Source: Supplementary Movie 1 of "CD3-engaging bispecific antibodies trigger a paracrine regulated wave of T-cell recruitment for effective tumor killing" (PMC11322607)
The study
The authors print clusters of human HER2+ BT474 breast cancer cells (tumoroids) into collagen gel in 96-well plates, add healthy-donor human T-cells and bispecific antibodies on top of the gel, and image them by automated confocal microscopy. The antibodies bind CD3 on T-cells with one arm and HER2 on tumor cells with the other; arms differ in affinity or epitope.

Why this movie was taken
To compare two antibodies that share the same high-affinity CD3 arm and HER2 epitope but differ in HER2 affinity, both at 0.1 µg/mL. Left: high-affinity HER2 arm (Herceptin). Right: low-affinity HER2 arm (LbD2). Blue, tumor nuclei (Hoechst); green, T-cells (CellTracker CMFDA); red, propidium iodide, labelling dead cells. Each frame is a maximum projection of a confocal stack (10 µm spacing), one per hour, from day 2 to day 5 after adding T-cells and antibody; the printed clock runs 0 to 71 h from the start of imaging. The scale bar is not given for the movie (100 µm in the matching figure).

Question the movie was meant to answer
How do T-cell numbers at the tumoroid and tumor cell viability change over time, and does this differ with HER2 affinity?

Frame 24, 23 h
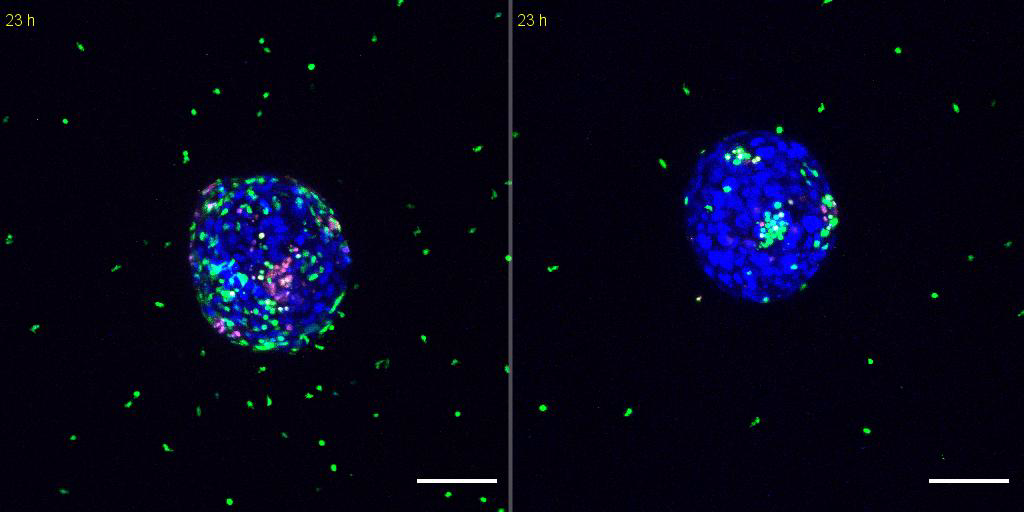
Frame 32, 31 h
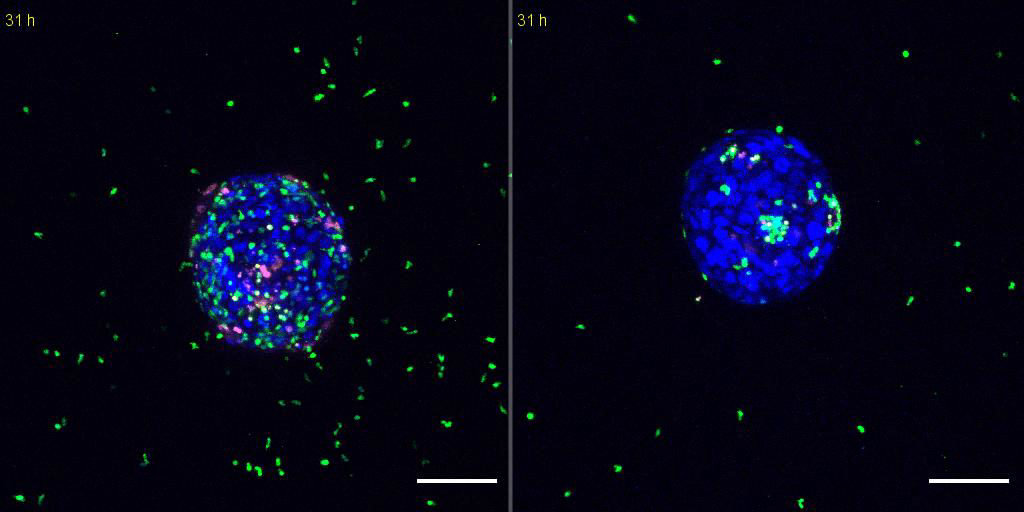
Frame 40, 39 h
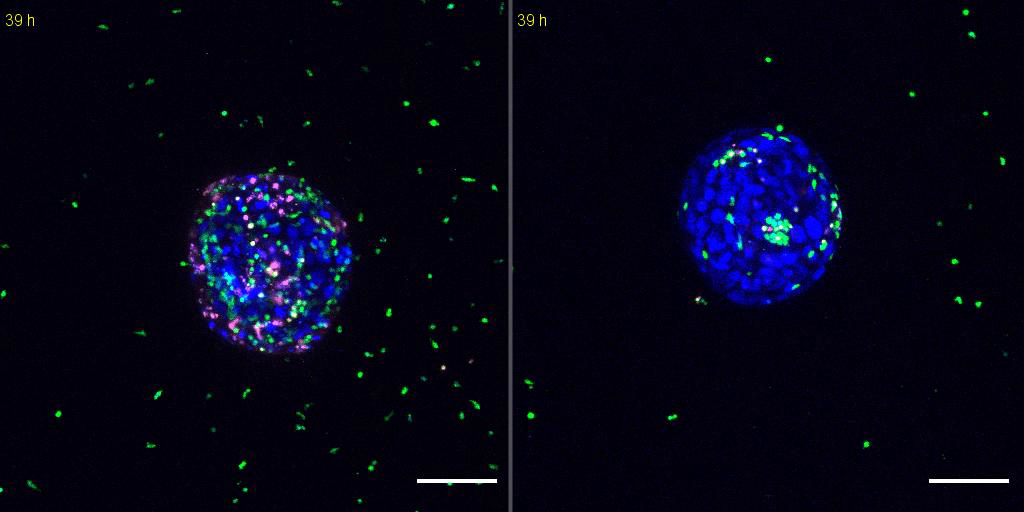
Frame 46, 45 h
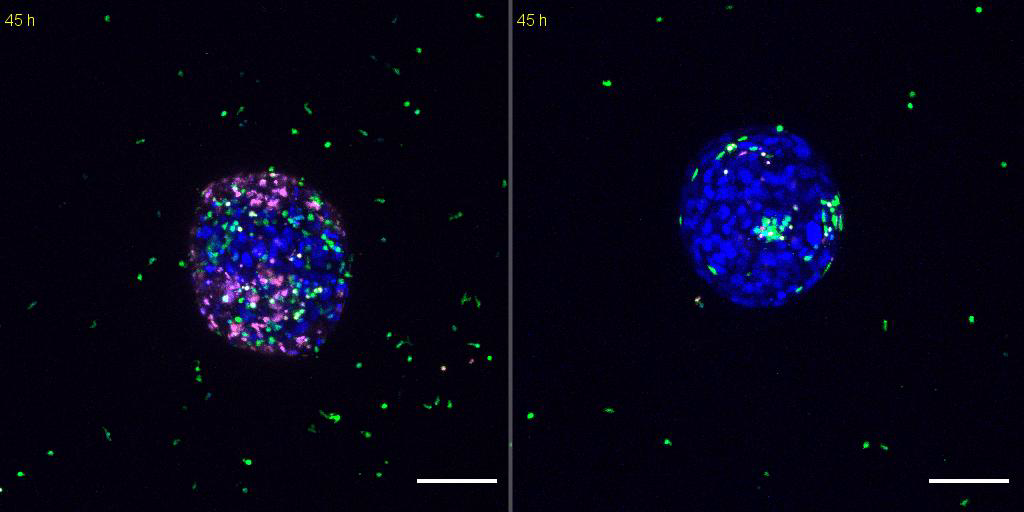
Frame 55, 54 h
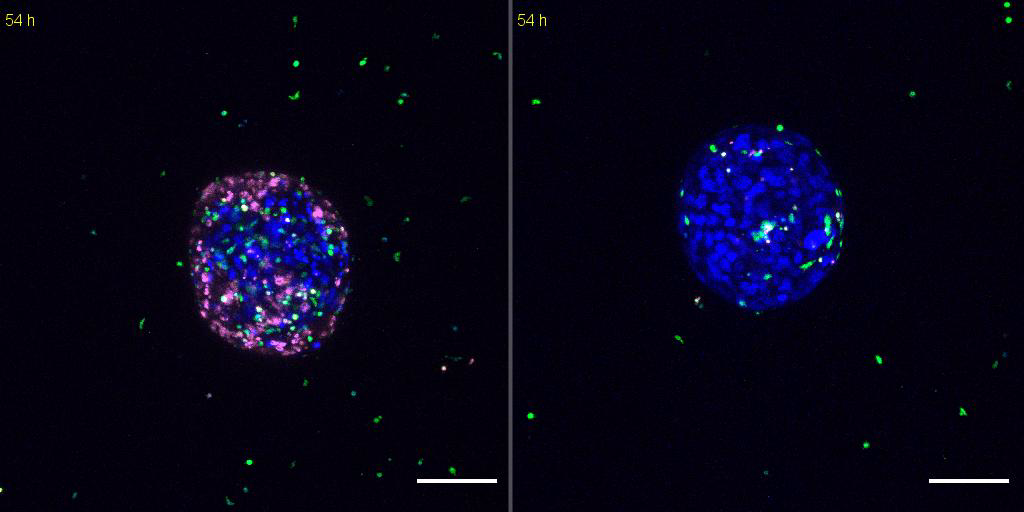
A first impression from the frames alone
One giant, evenly bright Hoechst body persists for about two days and lengthens beside the T-cells. Seen: from about 18-20 h one smooth, rounded or polygonal Hoechst body stands out as larger than its neighbours. It stays in the same place, is oval by about 42-46 h and becomes a tall bar by about 60-71 h. A darker zone lies around it at about 42-46 h, and T-cells stay next to it on the rim. It does not fill with propidium iodide; only small spots overlap it late. Inference: it could be a polyploid or endoreplicating tumor cell, a syncytium or fused nuclei, a cell-in-cell structure, or a small lumen holding DNA. A giant cell that survives prolonged T-cell contact would be notable. The notes do not mention it.

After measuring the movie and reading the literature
One large tumor nucleus-like body becomes a bar
In one of four tumor-cell clusters examined, a single large DNA-dye body lasted more than two days and changed from round to bar-shaped; it is probably one large nucleus or several close together, and the movie cannot tell these apart or show that it resists T-cells.

One body in one of four tumoroids carries this finding. The tests that would name it, single z-slices, unclipped dye content and a membrane label, cannot be run on these movies.

What is seen is real. Inside the right rim of the LbD2 tumoroid, a compact Hoechst body can be tracked in 54 of 55 frames from 18 to 72. Its axis ratio goes from about 1.3 to 2.6 and its projected area rises about 1.3-fold; assuming the bar is 100 um, it ends near 42 by 16 um. PI stays low, at most 7.4% of its pixels in any frame, while the same threshold marks 34% of the Herceptin tumoroid. A bar is visible at the same place in the paper's day-5 image, so the codec did not invent it. No other tumoroid repeats it: the longest comparable track is 10 detections in 153, and that body became rounder.

Parts of the first reading need correction. The body is clipped and block-compressed, so 'evenly bright' cannot be judged. It stands out partly because the tumoroid around it dims. Lengthening is not steady: it is rounder at 52-54, tilts, then stands upright, with a side lobe at about 57-63. T-cells are beside it, in projection, in 36 of 42 frames up to 60, supporting the first reader, but in only 1 of 12 afterwards.

My best account is a large nucleus or an apposed pair (about 60%), then stacked separate nuclei (about 27%). A true polyploid giant cell is less likely but not excluded; the body is smaller than a published 2D cut-off from a study that included BT474. Hoechst was applied only before printing, so a non-dividing cell could keep more dye, but killed tumoroids dim as well, so dilution is not the sole cause. Hoechst itself is reported to arrest cells in G2/M at micromolar doses; whether it did here is untested.

Surviving near T-cells is unremarkable in this tumoroid, since nearly all of it survives (0.8% PI-bright pixels; Fig. 5B). The paper shows the bar without comment, and the text and supplements examined do not discuss it. With one unrepeated, clipped object this is a minor curiosity. The original z-slices would settle one nucleus against several.

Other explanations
(1) Several separate nuclei stacked or aligned in the 10-um-step projection, about 27%. For: rounding at 52-54, side lobe, area growth, neighbour fading. Against: no gap along the bar (row maxima 235-254, y 220-248, frames 61-64), though clipping could hide one. Single z-slices would decide; none are available.
(2) True polyploid/endoreplicating giant cell, about 8%. For: only long-lived large body among four tumoroids. Against: about 300-500 um2 is below the 817 um2 2D cut-off (not directly transferable); ploidy unmeasurable.
(3) Cell-in-cell or syncytium, about 3%. For: dark zone, neighbour that fades. Against: no membrane label; the dark zone follows general dimming.
(4) Lumen or debris pocket, about 2%. Against: little PI, coherent movement.
(5) Codec artefact: rejected as the cause; the bar is visible in Fig. 5A day 5. Its straight edges may still be codec-shaped.
(6) Special resistance to T-cells: not supported. T-cells are adjacent in 36 of 42 frames, which is for it, but contact is only in projection and the whole LbD2 tumoroid survives (0.8% PI-bright pixels; Fig. 5B).

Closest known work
PMC10739852 (passages opened), nearest: Hoechst nuclear-size calling of polyploid giant breast cancer cells, BT474 among nine lines. Same: cell line, dye, large nucleus. Differs: mainly 2D, drug-induced, 817 um2 cut-off, no T-cells in the passages read.
PMC11468280 (passages opened): days-long live Hoechst imaging; cites antiproliferative and G2/M effects at micromolar doses. Differs: ARPE-19 and other cells, far lower dose.
PMC9489212 (abstract excerpt only): transient cell-in-cell structures resist T-cell killing. Differs: structures demonstrated there, none here.
PMC8435787, PMC10870057 (abstract excerpts only): PGCC reviews.
Left as new: only one uncharacterised body followed for about 54 h in a T-cell co-culture.

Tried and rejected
Frozen or repeated frames: change at the site is 16-43 grey levels at every step. Integrated Hoechst as ploidy: body clipped. Gap between two nuclei along the bar: none seen, uninformative under clipping. First census admitted clumps and crashed near its end; the second had failed masks at LbD2 16/24 and in Movie 2's fade; its tumMed at 24 is invalid. The third uses tracked detections and stops Movie 2 at frame 64. My earlier view that T-cell adjacency was brief was withdrawn after the hourly count. My earlier view that dye dilution explains the contrast was weakened, because killed tumoroids dim too.

